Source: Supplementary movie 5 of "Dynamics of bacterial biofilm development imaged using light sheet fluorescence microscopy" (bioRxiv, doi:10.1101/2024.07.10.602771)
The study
The authors grow bacterial biofilms on the inner wall of a transparent FEP tube (inner diameter 300 µm) at 37°C under slow medium flow, film them by light sheet microscopy, and test how added substances affect them.

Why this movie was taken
A Staphylococcus aureus biofilm first grows in clear MIX6 medium; 19-20 h after inoculation this is replaced by conditioned medium, the filtered supernatant of a 24 h S. aureus and Pseudomonas aeruginosa coculture. It was used undiluted or diluted 1:1 with MIX6; the movie covers both, probably one after the other, but the order is not stated. S. aureus cells express mCherry2-L (orange; red on the title card), POPO-1 marks extracellular DNA (blue) and WGA Alexa Fluor 488 marks the polysaccharide adhesin PIA (green). Conditioned medium itself has blue background fluorescence. Frames are probably maximum intensity projections, 30 min apart; time in hours is printed. The full camera field is about 373 µm wide; any cropping is not stated.

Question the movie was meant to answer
What, if anything, happens to an established S. aureus biofilm after the medium is switched, and when?

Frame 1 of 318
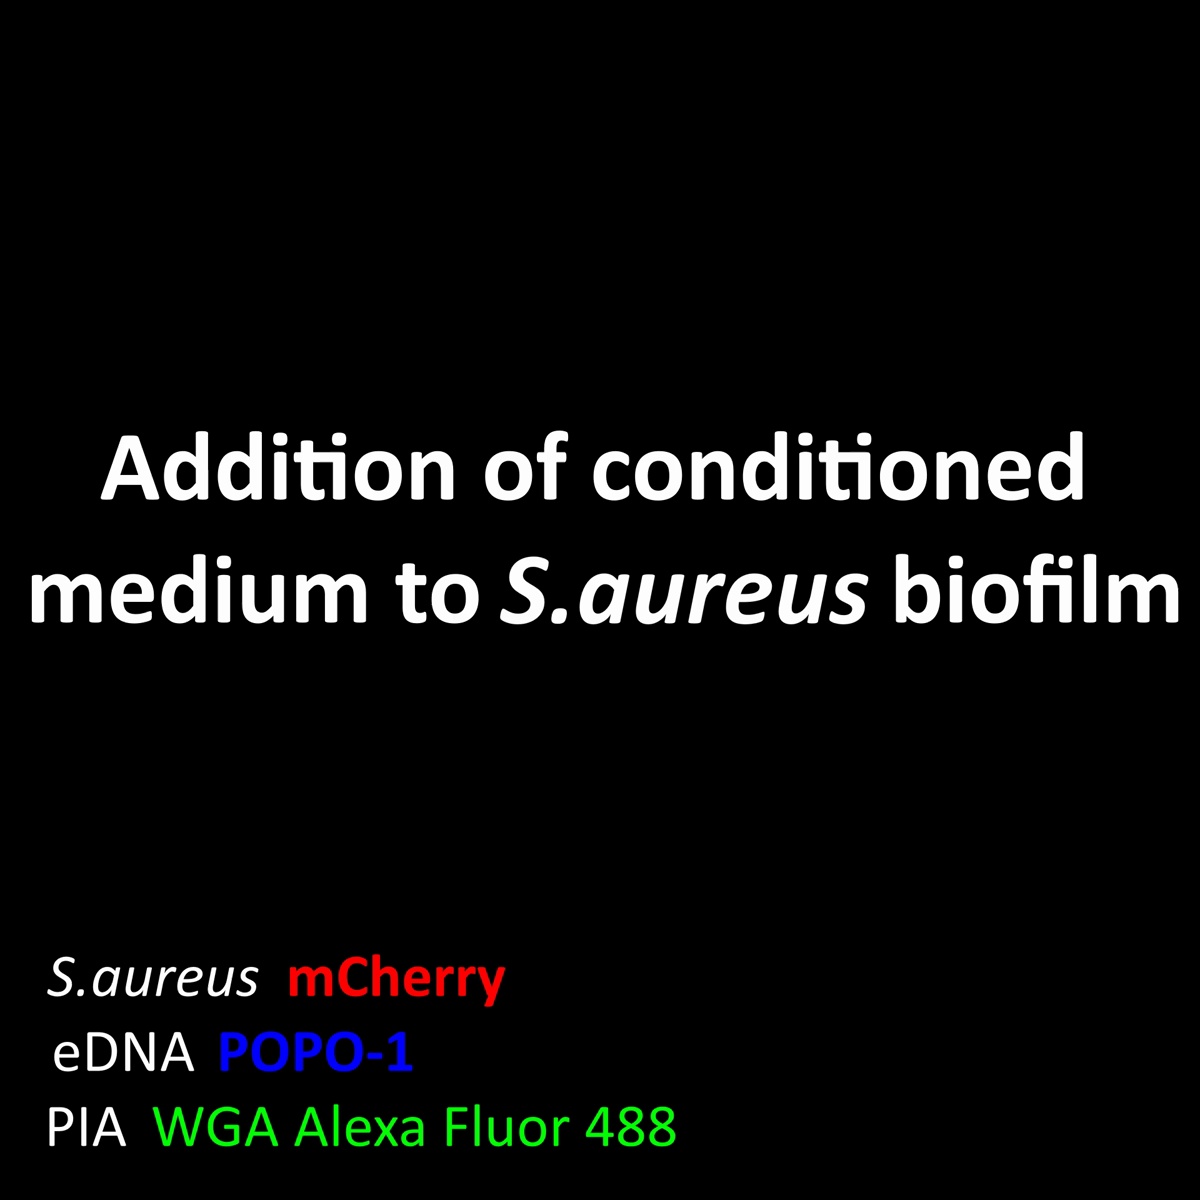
Staphylococcus aureus builds a biofilm by sticking to a surface, here the inner wall of a narrow tube, then dividing into clusters held together by a matrix the cells largely make themselves. Part of that matrix is PIA, a positively charged poly-N-acetylglucosamine that glues cells to one another, and part is extracellular DNA, released mainly by lysing cells; surface proteins, unlabelled here, also contribute. mCherry2-L reports the cells, POPO-1 the eDNA and WGA the PIA, although WGA can also bind N-acetylglucosamine in the staphylococcal wall. Slow flow feeds the biofilm and carries off loosened cells.

The experiment asks whether an established biofilm holds together when its medium is replaced by the secreted products of a coculture with Pseudomonas aeruginosa. In other work, that species releases the staphylolytic protease LasA, other proteases, and respiratory inhibitors such as HQNO and pyocyanin, while S. aureus makes its own nuclease and proteases. The filtrate could therefore lyse cells, cut the matrix or only slow growth, and it is also depleted of nutrients. Loss of cells and matrix together would suggest detachment; fading mCherry with rising eDNA would suggest lysis, bearing in mind the filtrate's own background in the POPO-1 channel.

This frame is only the title card, so the biofilm's starting state is not yet visible.

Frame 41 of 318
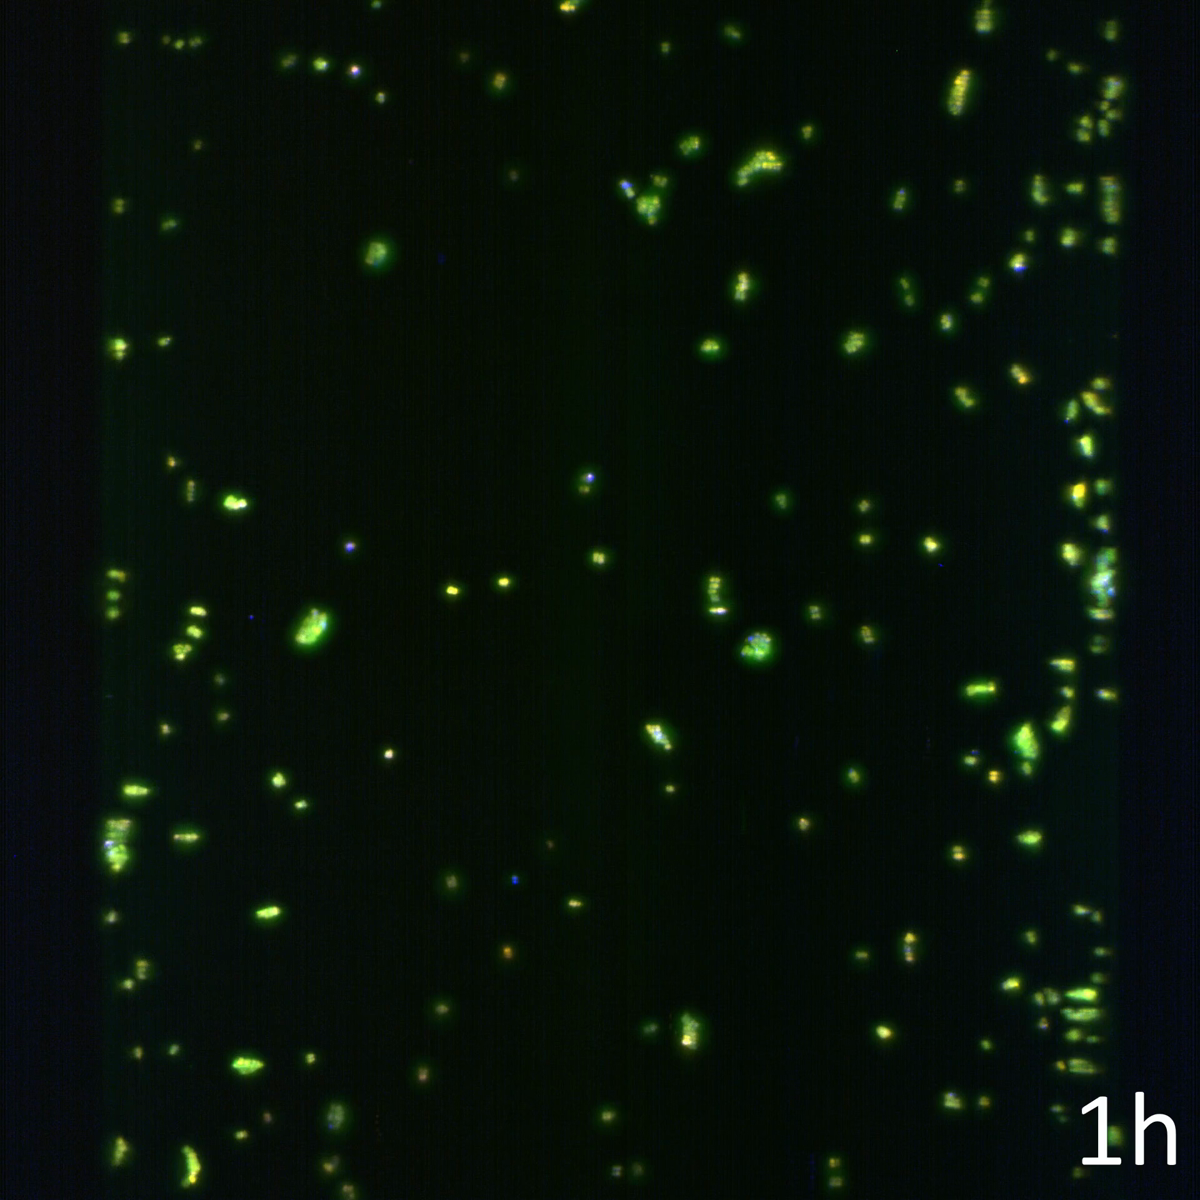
At 1 h, Staphylococcus aureus is still in the attachment stage: scattered colonisers hold onto the tube wall as pairs, tetrads and a few larger clumps, with most of the surface bare. The pairs and tetrads fit cocci that stay joined after dividing. The larger clumps probably landed as aggregates, since an hour allows only about two or three doublings, unless the clock started after an attachment period. Cells look denser along the sides partly because the projection sees the curved wall edge-on there.

WGA already coats nearly every mCherry-positive group, most strongly the clumps. This could be early PIA carried over from the inoculum, but WGA binding to the cell wall would look similar, so it does not yet prove a shared matrix. POPO-1 marks only isolated spots on or beside cells, probably DNA from a few lysed or leaky cells, since the dye enters intact cells poorly. No continuous eDNA network exists yet. The medium switch is still about 18 h away.

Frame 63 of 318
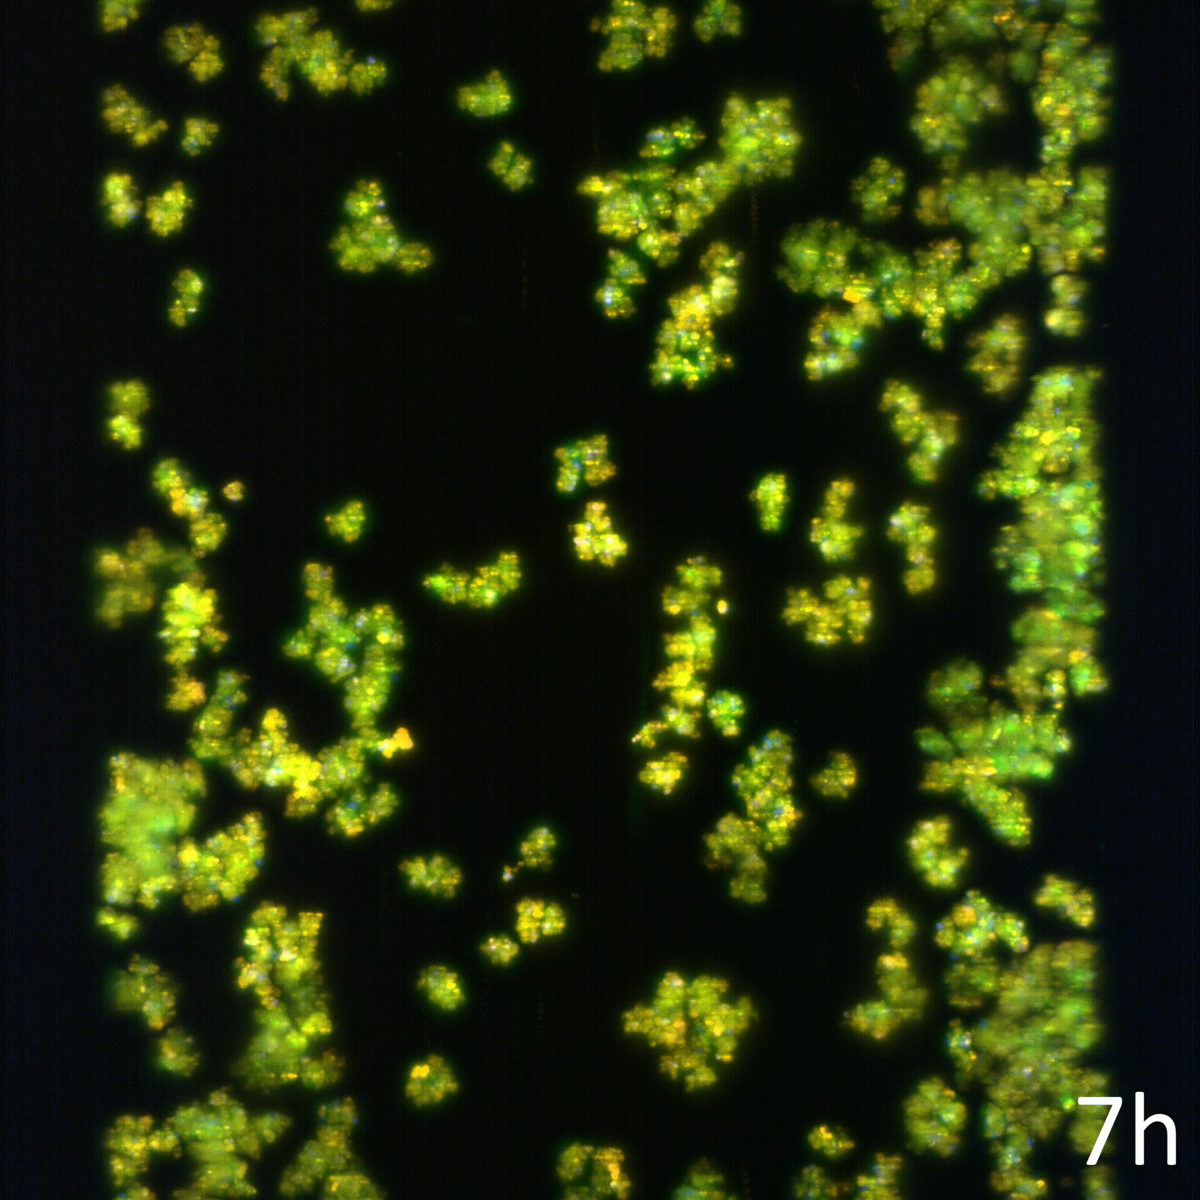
Staphylococcus aureus has moved from attachment to clonal growth: most founders stay put and multiply in place, so the pairs and tetrads of 1 h are now lobed, grape-like microcolonies. If the field is uncropped, as the tube's width suggests, many are about 15-40 µm across. Daughters stay together because cocci divide in successive perpendicular planes and remain stuck to one another, which gives the lumpy outline. From about 4 h, neighbouring colonies meet and fuse, fastest where founders were dense near the tube sides, while the sparsely seeded middle keeps bare wall. Growth outpaces any washout by the flow.

WGA covers the new cells, consistent with continued PIA or new cell wall, but both WGA and mCherry dim by a third or more between about 3 and 6 h as the colonies enlarge. Dilution of both labels among new cells is one explanation; a change in free dye, illumination or display is another. mCherry then turns upward from 6.5 h and gains on WGA by 7 h, unevenly between cells, so raised expression is possible but a display change is not excluded. POPO-1 remains as small spots inside colonies, probably DNA from occasional lysed cells, without a visible network.

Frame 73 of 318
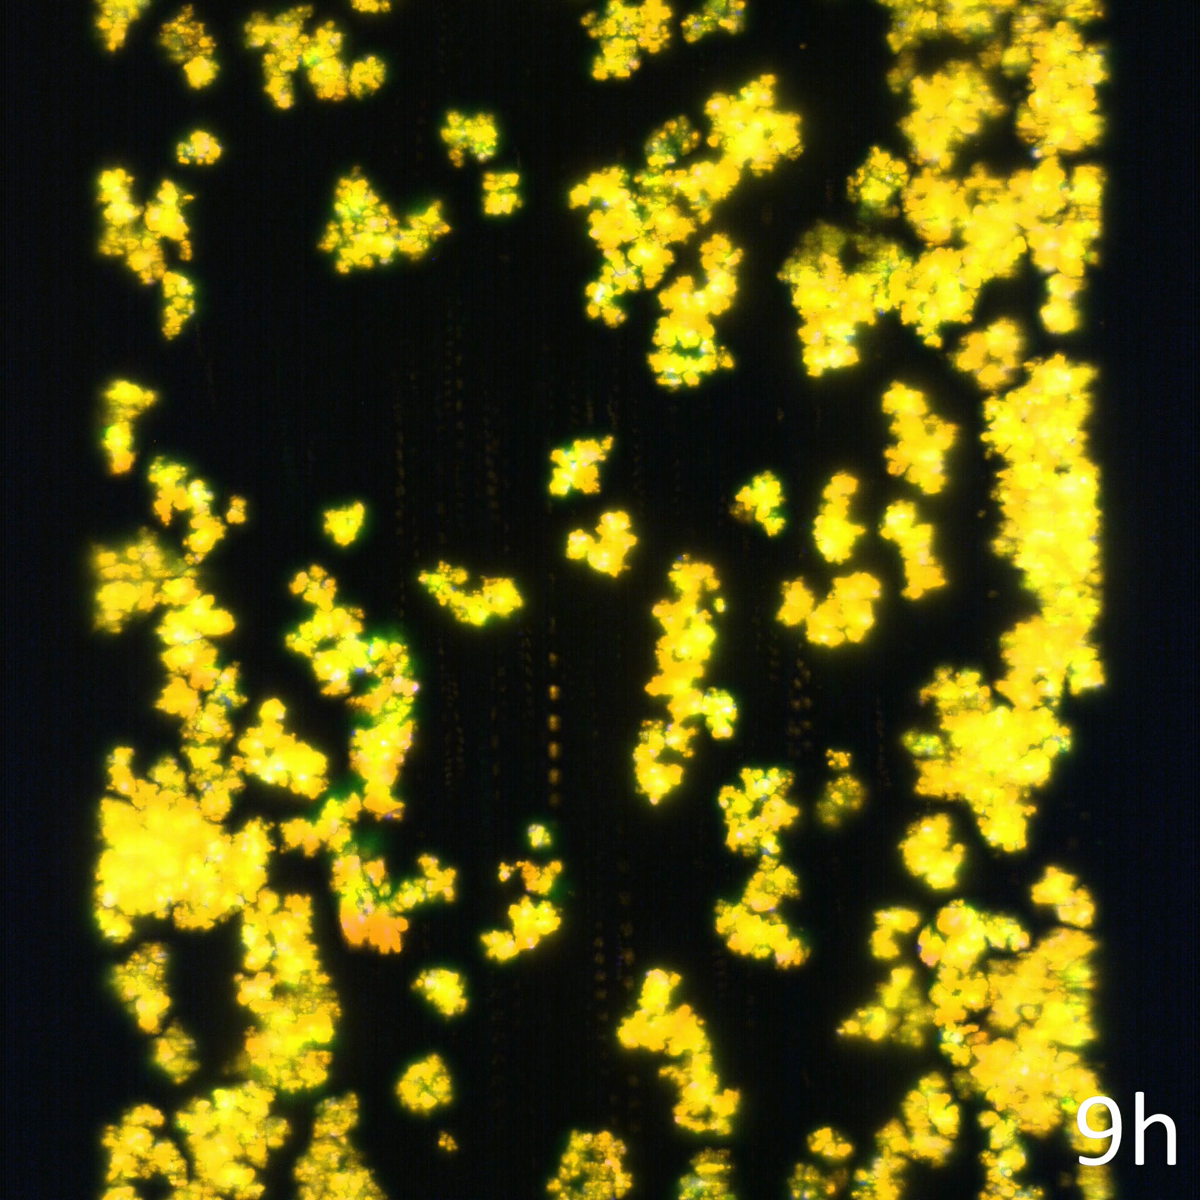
Staphylococcus aureus colonies now brighten, thicken and begin to yield to the flow. mCherry2-L keeps climbing steeply across the field after its upturn near 6.5 h and far exceeds the growth in colony footprint. WGA rises too but less, and the mCherry gain is progressive and leaves some WGA-rich patches behind, so a single display rescaling cannot explain all of it. More fluorescent protein per cell probably contributes, perhaps because slower division dilutes it less, along with denser packing.

Microcolonies also move as cohesive pieces. One lobe near the left side separates from its neighbours and slides along the tube axis, while the large rosette in the sparse middle becomes lopsided, then stretches lengthwise. Cell-to-cell adhesion there apparently outlasts the wall attachment. WGA haze beside these pieces may be stretched or exposed PIA. Faint dotted trails along the axis are probably drifting cells or small clumps caught at successive imaging planes.

Most colonies stay attached, and POPO-1 shows no lysis burst. This shedding precedes the medium switch by several hours, so some detachment is baseline behaviour.

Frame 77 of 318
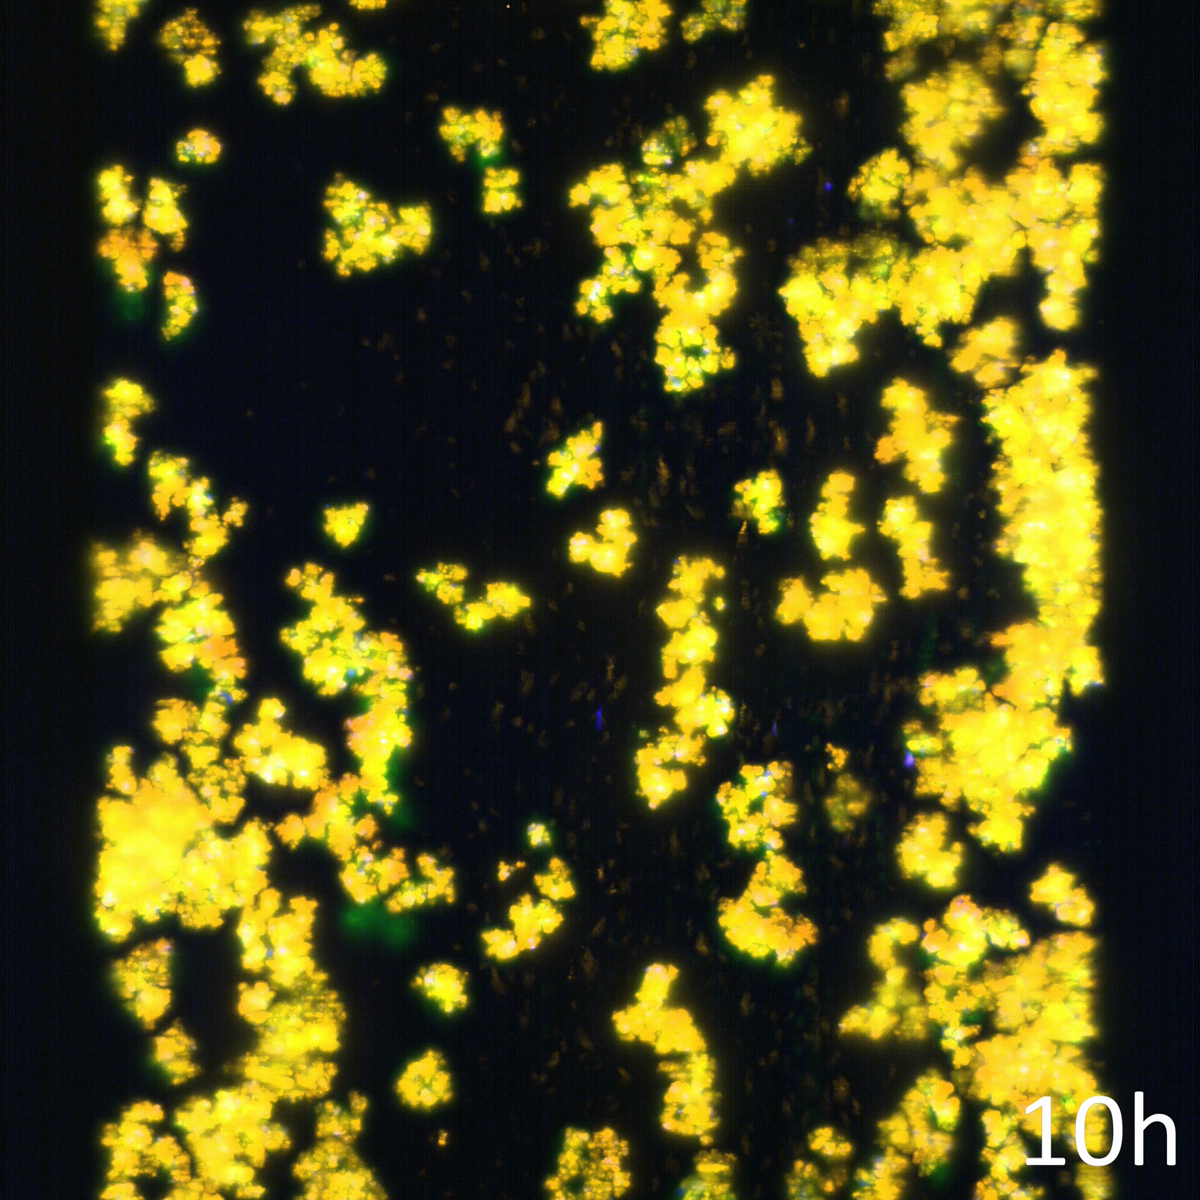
The Staphylococcus aureus biofilm is mostly consolidating, its colonies widening little over this hour while most keep their place on the wall. The exceptions are loosely held lobes that seem to swing in the flow while still tethered. In the lower-left colony, the mCherry-rich lobe hanging free at 9 h draws back toward its neighbours. WGA signal without matching mCherry first lay on one side of the cells and now lies on the other, and a similar offset appears at an upper-left colony. If the channels are recorded in turn, a moving lobe would produce this mismatch, so the haze I earlier read as stretched or exposed PIA is more probably displaced colony.

Many faint mCherry specks now scatter across the lumen instead of forming axial trails. They are probably shed cells or small clumps, but a change in flow could also alter how they register, so increased shedding is uncertain. POPO-1 adds only isolated spots and streaks, giving no sign of mass lysis.

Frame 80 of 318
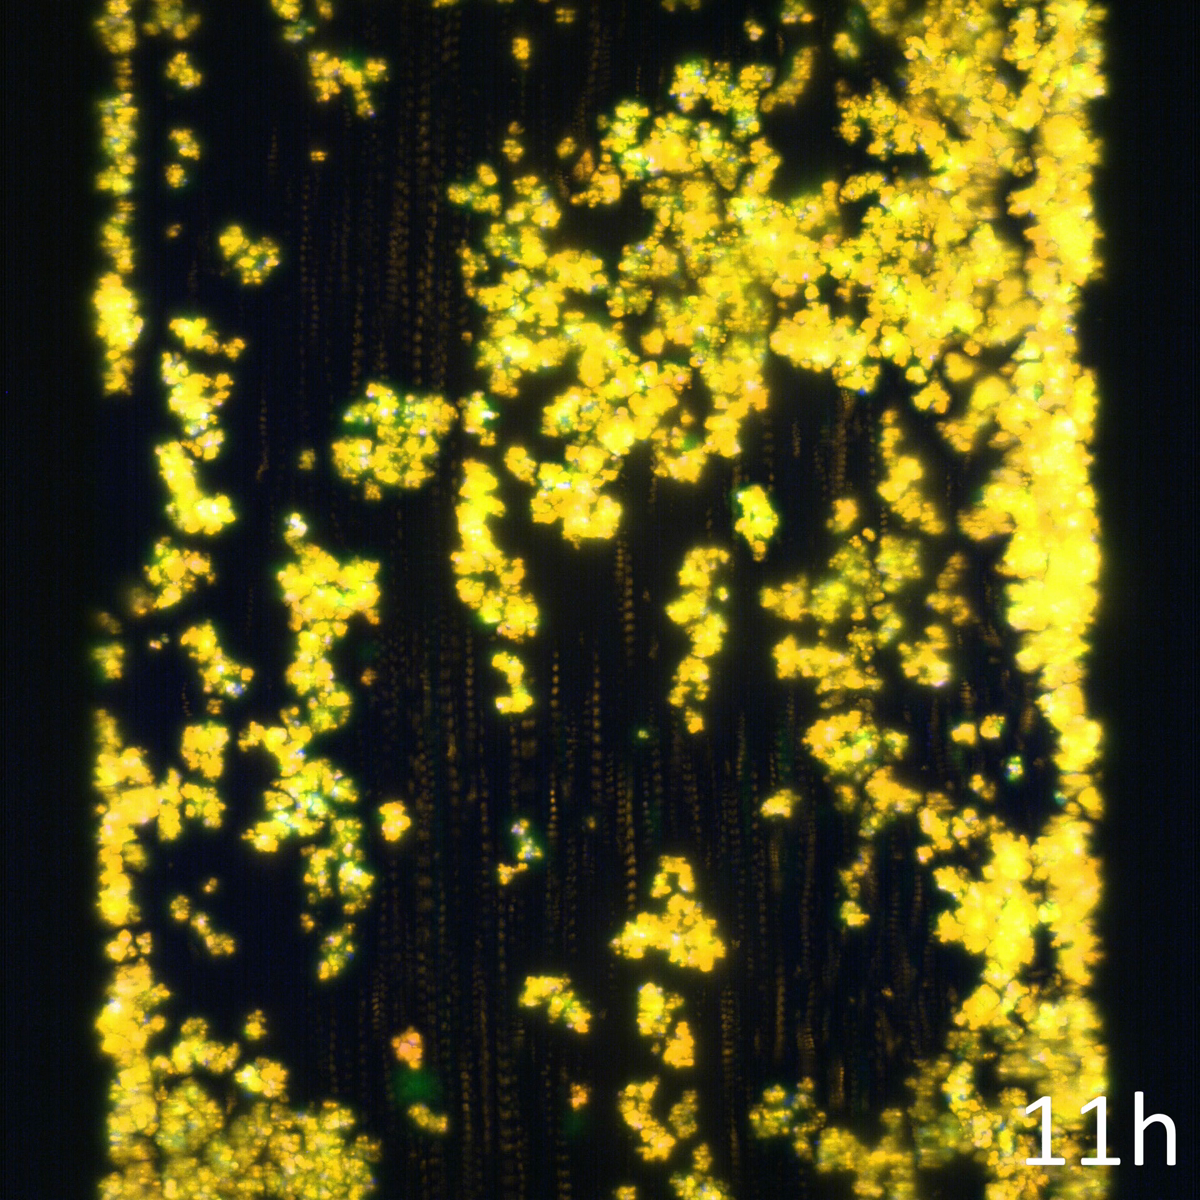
The Staphylococcus aureus biofilm has reorganised far faster than it could grow. The broad mass on the lower left wall has thinned to a narrow band, while a granular, porous raft now spans the upper centre and compact clumps occupy wall that was bare an hour ago. A central column with its small satellite and a WGA-edged colony beside it hold their places, arguing against a simple shift of the field. Weakly anchored pieces have probably slid, spread, or peeled off and lodged again, with others arriving from upstream; the paths between are not visible here.

Shed cells or small clumps again register as beaded axial trails, so the scatter at 10 h was more probably altered or slowed flow than extra shedding. A change in shear could also have moved the colonies. POPO-1 remains in small spots, so nothing suggests mass lysis. Large-scale rearrangement thus occurs about 8 h before the medium switch.

